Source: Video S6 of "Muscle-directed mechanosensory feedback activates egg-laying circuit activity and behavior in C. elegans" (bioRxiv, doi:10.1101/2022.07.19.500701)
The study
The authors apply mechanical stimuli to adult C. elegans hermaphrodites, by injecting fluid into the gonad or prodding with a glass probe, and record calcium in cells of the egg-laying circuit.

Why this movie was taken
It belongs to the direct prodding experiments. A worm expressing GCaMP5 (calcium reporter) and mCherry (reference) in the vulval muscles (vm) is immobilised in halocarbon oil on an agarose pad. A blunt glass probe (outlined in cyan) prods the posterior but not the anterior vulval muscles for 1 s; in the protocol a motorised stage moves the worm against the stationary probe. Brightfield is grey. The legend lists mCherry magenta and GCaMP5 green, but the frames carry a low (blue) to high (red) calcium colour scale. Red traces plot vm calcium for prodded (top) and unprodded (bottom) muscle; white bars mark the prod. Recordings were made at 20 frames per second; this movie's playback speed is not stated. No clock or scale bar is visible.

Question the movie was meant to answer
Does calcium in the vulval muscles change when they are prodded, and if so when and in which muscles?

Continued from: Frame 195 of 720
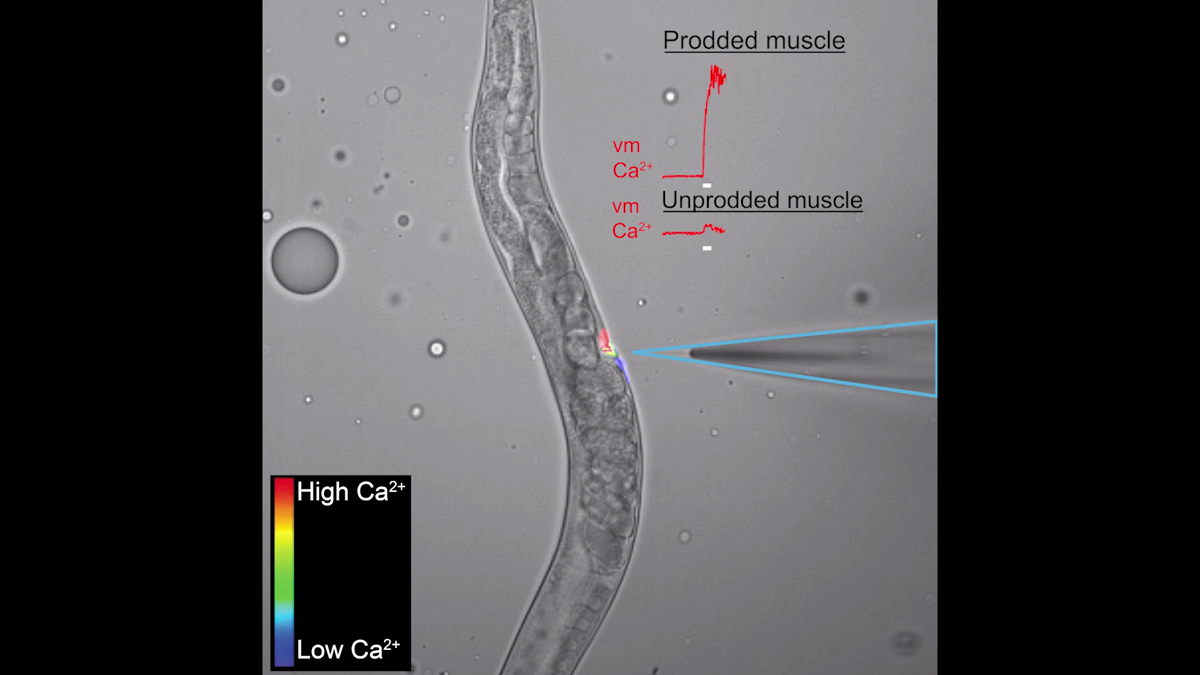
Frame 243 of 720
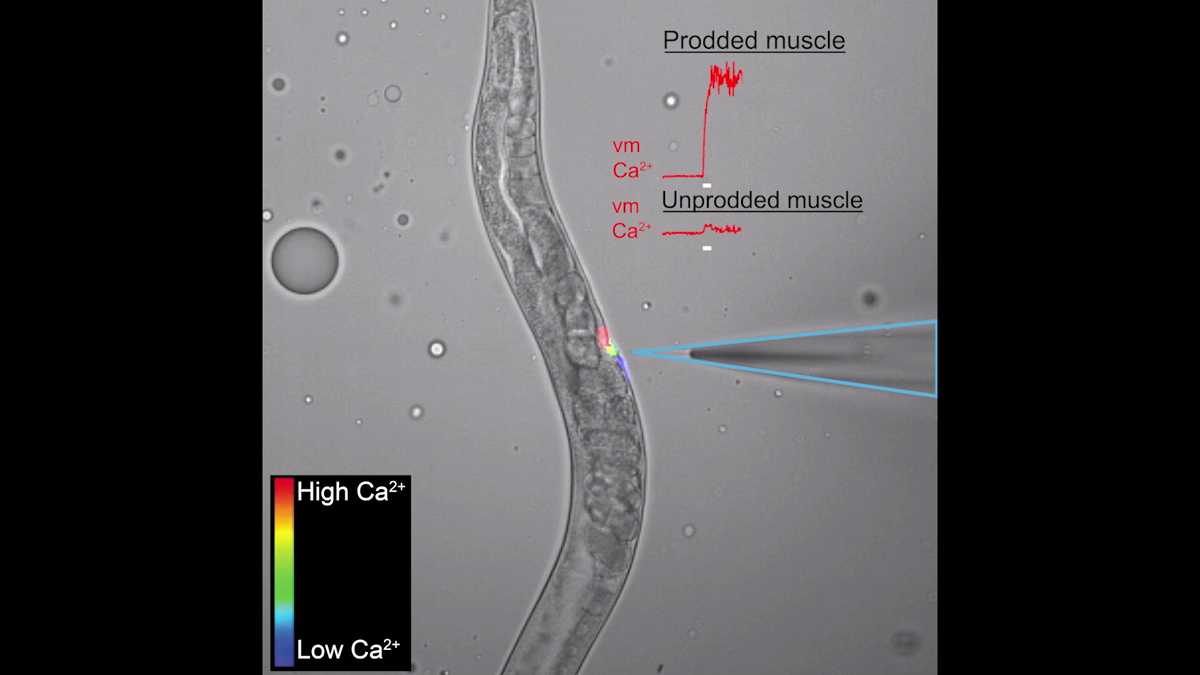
The prodded vulval muscles hold their calcium high without further strain. Their trace keeps jittering around the same plateau, now roughly four seconds after release judged against the 1 s prod bar, and shows no sustained fall. GCaMP5 decay alone should have lowered the signal by now, so some entry or store release probably continues, or clearance is overwhelmed. Prolonged depolarisation and leak through strained membrane both remain possible, and the probe tip cannot be supplying force because the body wall stays unindented.

Within the active patch, the vulval end reads more consistently intermediate while the part farther from the vulva stays at the top of the scale. The intermediate zone has grown by more than half while the top-of-scale zone has not shrunk, so this is not clearance: more of the vulval end is probably loading, or the muscle is unfolding into view as the shallow dip fills out.

The unprodded group remains low, and no egg emerges. Its trace keeps small ripples just above baseline rather than settling fully, so weak coupling or signal from its bright neighbour cannot be dismissed in favour of deformation alone.

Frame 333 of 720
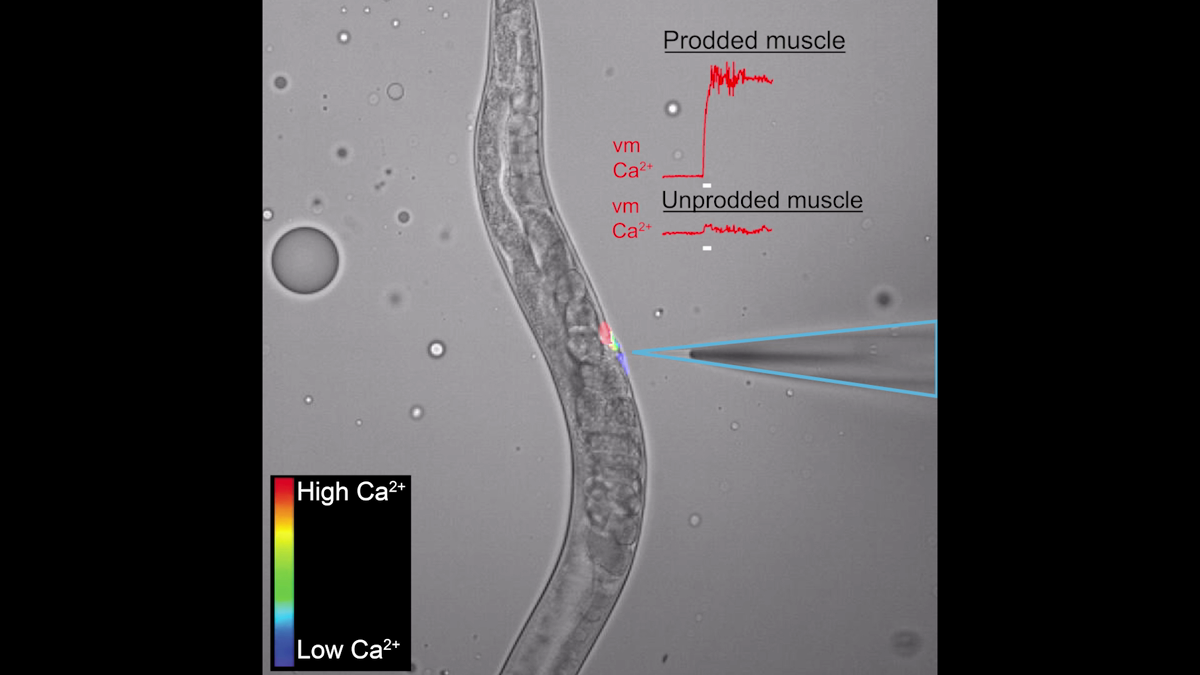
The unprodded vulval muscles give a brief twitch-like movement while the prodded ones still hold high calcium. About six seconds after release, judged by the prod bar, the unprodded muscle shortens by roughly a sixth within about four frames, its far end pulling toward the vulva, and largely re-extends within half a second. Its trace ripples upward over the same moments, to nearly the height of the step seen during the prod, and is falling again by the end. With no probe contact, this is probably a weak spontaneous or coupled twitch, although the neighbouring embryos also jerk slightly, so body movement may contribute. It is far smaller than the prodded response, does not open the vulva and releases no egg.

The prodded trace becomes steadier. Its large jitter dies away soon after the interval begins, about four to five seconds after release, while its average stays near the plateau, perhaps dipping slightly. Calcium entry or store release therefore probably still nearly matches removal. The part farther from the vulva stays at the top of the scale, while the vulval end now includes more low-to-intermediate calcium, consistent with local clearance or a shift in the muscle's position.

The jitter subsided at almost the same signal level and with little change in background body movement, so neither saturation noise nor tissue movement explains it well.

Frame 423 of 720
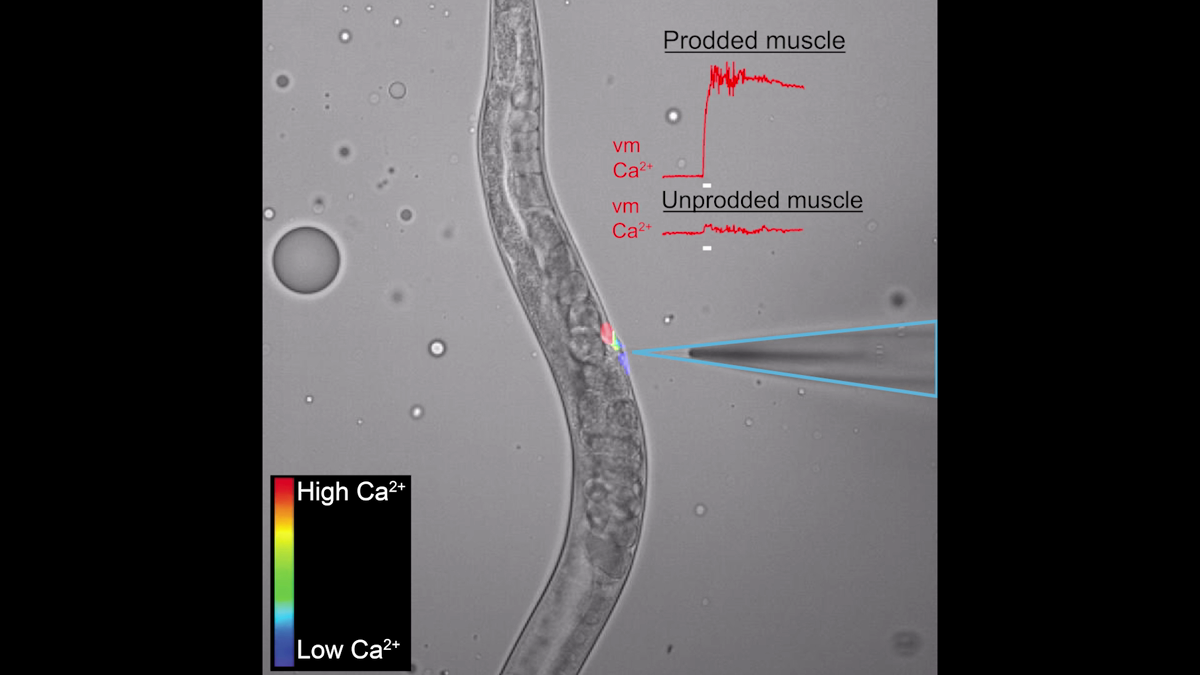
The prodded vulval muscles have begun to recover, but very slowly. Their trace, now smooth, slopes steadily down and has lost only about a tenth of its rise by roughly twelve seconds after release, judged by the prod bar. Calcium removal therefore now slightly exceeds supply. GCaMP5 normally decays within a second or so once calcium falls, so continued entry, store release or overloaded pumps are probably holding calcium up. In other recordings, ordinary vulval muscle twitches end within a few seconds, so this tail suggests prolonged depolarisation or a leak that is slow to reseal. The part farther from the vulva stays at the top of the colour scale, so the decline shows mainly in the trace.

The unprodded muscles remain low, and their last ripple subsides to just above baseline, so the neighbour's long activation still has not recruited them. No egg emerges.

The smooth decline also argues that the measured ratio is no longer pinned at a ceiling, weakening the earlier saturation concern.

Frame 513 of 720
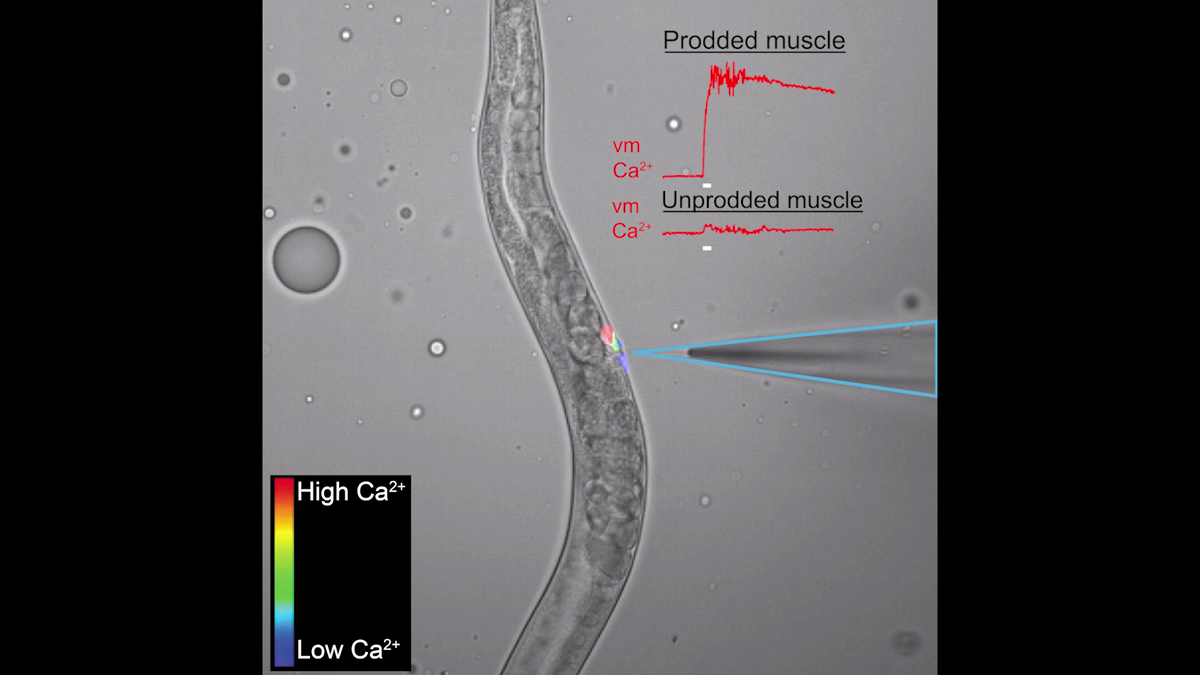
The prodded vulval muscles go on clearing calcium slowly, with no new activation. Their trace falls along the same smooth, shallow slope and has lost roughly a seventh of its plateau rise by about fifteen seconds after release, judged by the prod bar. If this slope held, half-recovery would take tens of seconds, so calcium pumps are probably working against a persistent source. A slowly resealing membrane leak would fit such a featureless decline; prolonged depolarisation with open voltage-gated channels or continuing store release could produce it too. The part farther from the vulva still reads near the top of the scale, but that zone has begun to shrink, by roughly a sixth, so recovery now shows in the calcium map as well.

The unprodded muscles remain low, their trace flat just above its starting level. Both groups are now free of fast fluctuations, but they lost them at different times, the prodded jitter a few seconds before the last unprodded ripple, so a single shared source is not indicated. The vulva shows no visible opening and no egg emerges, so this one-sided calcium load does not by itself drive egg release.

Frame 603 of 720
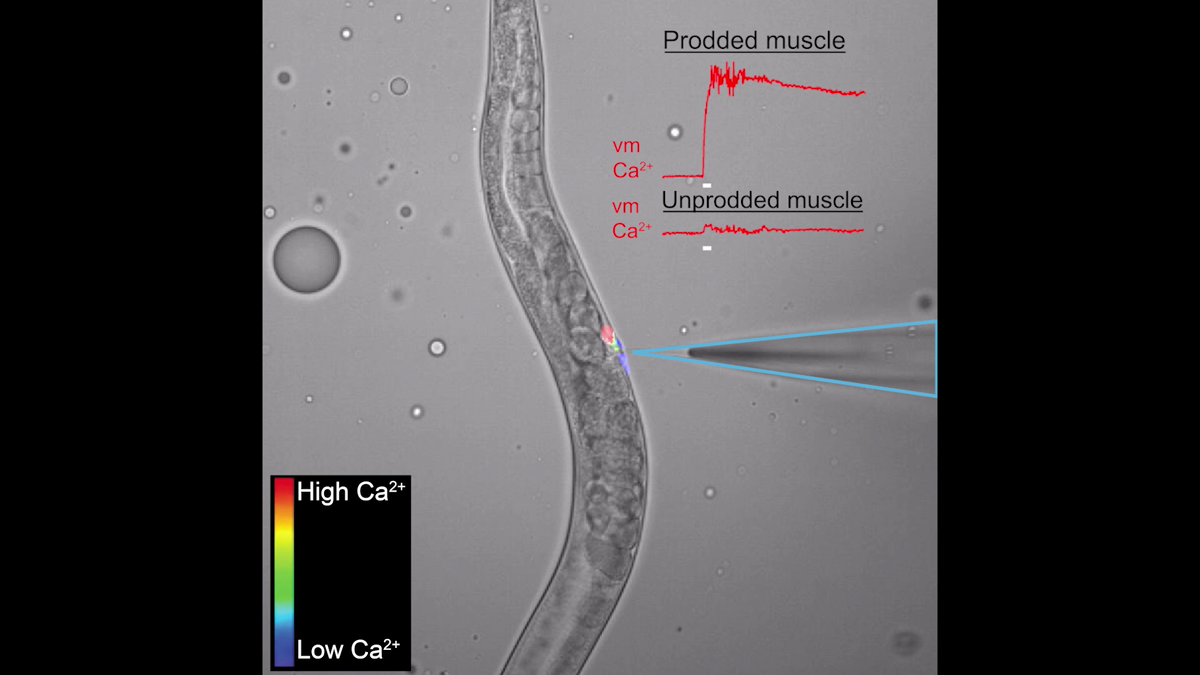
The prodded vulval muscles have nearly paused in their recovery. Their trace falls slightly further, then flattens with a few tiny ripples at roughly five-sixths of its plateau rise, about nineteen seconds after release judged by the prod bar. Supply and removal roughly match for the moment. The part farther from the vulva remains at the top of the calcium scale, though this zone is somewhat smaller again, and the strip along the outer edge of the vulval end now reads low, so the load is still uneven and is clearing from that side first. A leak that has only partly resealed, or lasting depolarisation that holds voltage-gated channels open, could sustain the remainder; the pause is too short to show that a stable level has been reached.

The unprodded muscles stay low, their trace flat just above its starting level, so this sustained load still does not recruit them. No egg emerges.

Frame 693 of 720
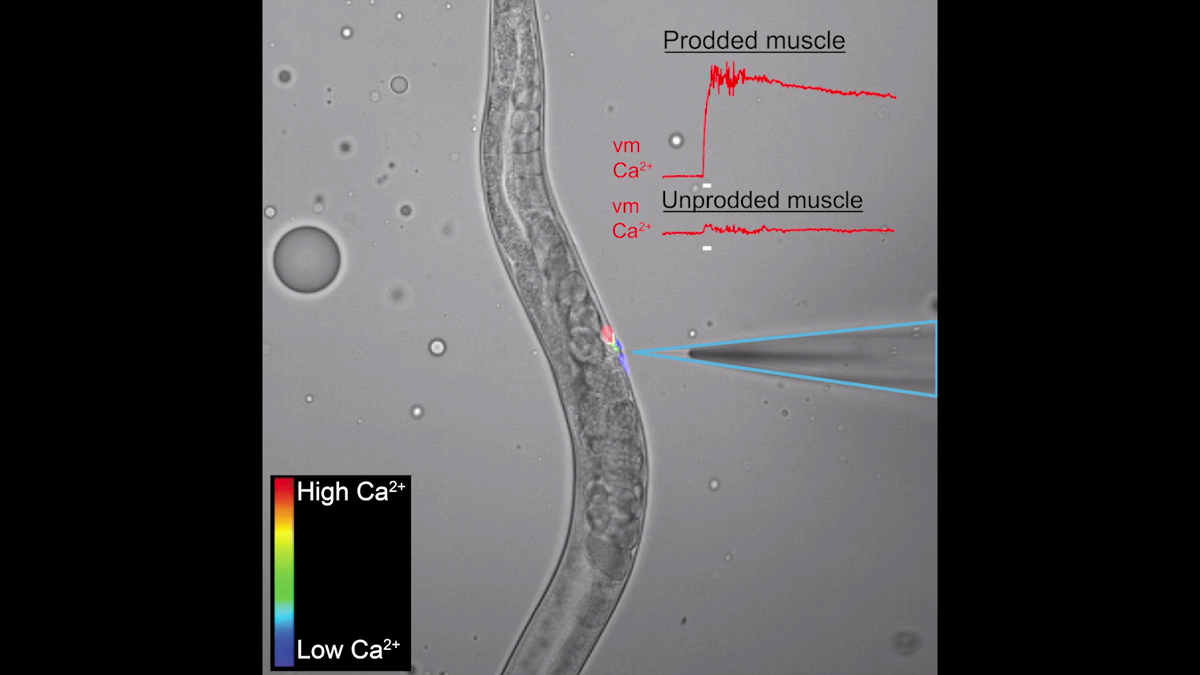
The prodded vulval muscles are clearing calcium again, still very slowly. After its brief levelling, their trace slopes gently downward and retains roughly four-fifths of its plateau rise about twenty-three seconds after release, judged by the prod bar. Removal therefore slightly outpaces supply, probably because a persistent source is fading: a membrane leak gradually resealing, or prolonged depolarisation subsiding. The trace alone cannot separate these. The part farther from the vulva still reads at the top of the calcium scale, but that zone is about a quarter smaller than when the decline began, so the map shows the same slow recovery.

The unprodded muscles remain low and flat just above their starting level, and no egg emerges. In this animal, a 1 s prod thus gives a fast calcium rise largely confined to the strained muscles and far outlasting the strain. Long tails also follow injection in the same study, without a probe on the vulva, but in one such recording the signal had roughly halved about thirteen seconds after leaving its peak. The decay here is slower still, so injury cannot be excluded alongside physiological mechanosensing.

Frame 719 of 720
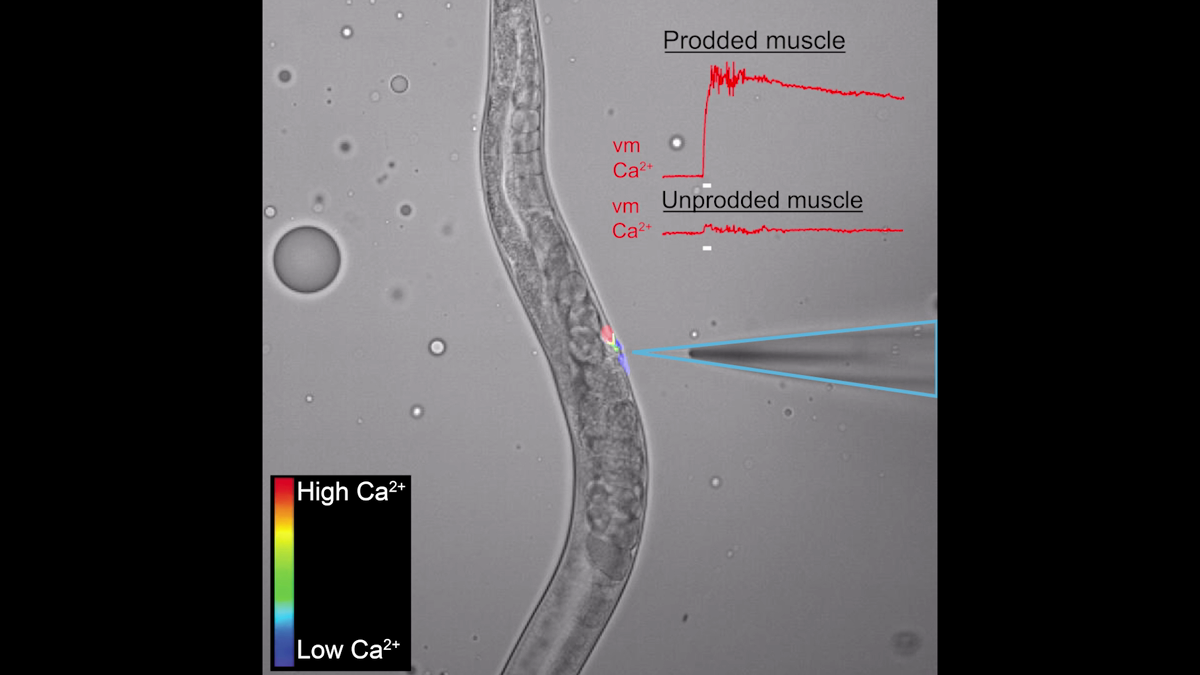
The prodded vulval muscles barely change over this last second or so. Their trace edges along the same shallow decline and still holds nearly four-fifths of its plateau rise about twenty-four seconds after release, judged by the prod bar. Calcium removal still only slightly exceeds supply, and the part farther from the vulva stays at the top of the scale. The unprodded muscles remain low and flat, and no egg has been laid.

The recording thus ends before recovery. In this animal, the posterior muscles turn a brief local strain into a fast, long-lasting calcium load without strongly recruiting their anterior partners, so local activation is the simplest reading. Whether the strain acts through mechanosensitive channels, voltage-gated entry or a membrane leak is not settled here. Full recovery followed by a second response to a prod would argue against lasting injury, while blocking voltage-gated channels would test the amplification step.

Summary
Paired anterior and posterior vulval muscles open the vulva; from other work, an egg usually leaves when both contract together (PMC5142809). Here both groups rest at low calcium until the probe indents the body wall (frame 125). By frame 127, about 0.1 s later if each frame is one 20-per-second recording, calcium in the prodded posterior muscles starts to climb. It passes half of its plateau by about frame 132, roughly a third of a second after indentation, and reaches the plateau about 0.2 s after release (frame 153). Stretch probably depolarises the muscles and voltage-gated channels amplify entry, though membrane damage could also admit calcium. The signal fluctuates around the plateau, then declines slowly. At frame 719 it still holds nearly four-fifths of the plateau rise, about 24 s after release by the prod bar or about 29 s by frame count. Removal thus barely outpaces any remaining supply. The unprodded anterior muscles make only a small step during the prod, return close to baseline, and give one brief twitch-like shortening with a similarly small ripple about six seconds after release (frames 299–315). No egg emerges.

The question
Yes: in this animal, calcium rises strongly in the prodded muscles, starting within about two frames of visible indentation, and outlasts the strain. The unprodded muscles barely change. The movie answers this clearly for timing and side: frames 1–123 give the resting baseline, 125 and 127 the onset, 127–153 the rise, 149 persistence after the pit disappears, and 195–719 the long plateau and tail. It answers only partly whether the small unprodded step is real, because those muscles were also bent, bright neighbouring signal could enter their measured region, and a ripple of nearly the same height occurs later without any prod. One animal and one prod, with no neurons imaged, cannot establish the mechanism, exclude injury or show how reliable the response is.

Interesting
1. Calcium stays high long after a brief strain. This could mean a membrane leak, prolonged depolarisation or store release. In an injection recording from the same study, vulval muscle calcium also outlasts the stimulus but halves about thirteen seconds after leaving its peak, so this tail is longer; in that pairing, the L-type channel blocker nemadipine leaves only a small response. The persistence is clear; its cause is not. Repeat prods after recovery, a membrane-impermeant dye to reveal leaks, and nemadipine or store-release mutants during prodding would separate these.

2. The active group is uneven: the vulval end of the prodded muscle loads later, stays intermediate, and is the first to read low again, while the zone away from the vulva stays at the top of the scale and shrinks by about a quarter during the decline. Single cells may clear calcium at different rates, or vm1 and vm2 may respond differently. I am moderately confident in the pattern, but overlap or mixed signal at the boundary could produce it. Faster confocal imaging with cell-specific reporters would test this.

3. Fast fluctuations in the prodded trace follow release and fade within about four to five seconds, while the unprodded ripples last a few seconds longer and end with the twitch-like shortening. Background body movement changes little when the prodded jitter stops, so movement is a weak explanation for it; noise in the measured ratio or its region remains possible. The later twitch may be spontaneous or weakly coupled activity; I am unsure. Checking the mCherry channel alone, and gap-junction or synaptic-release mutants, would test these.

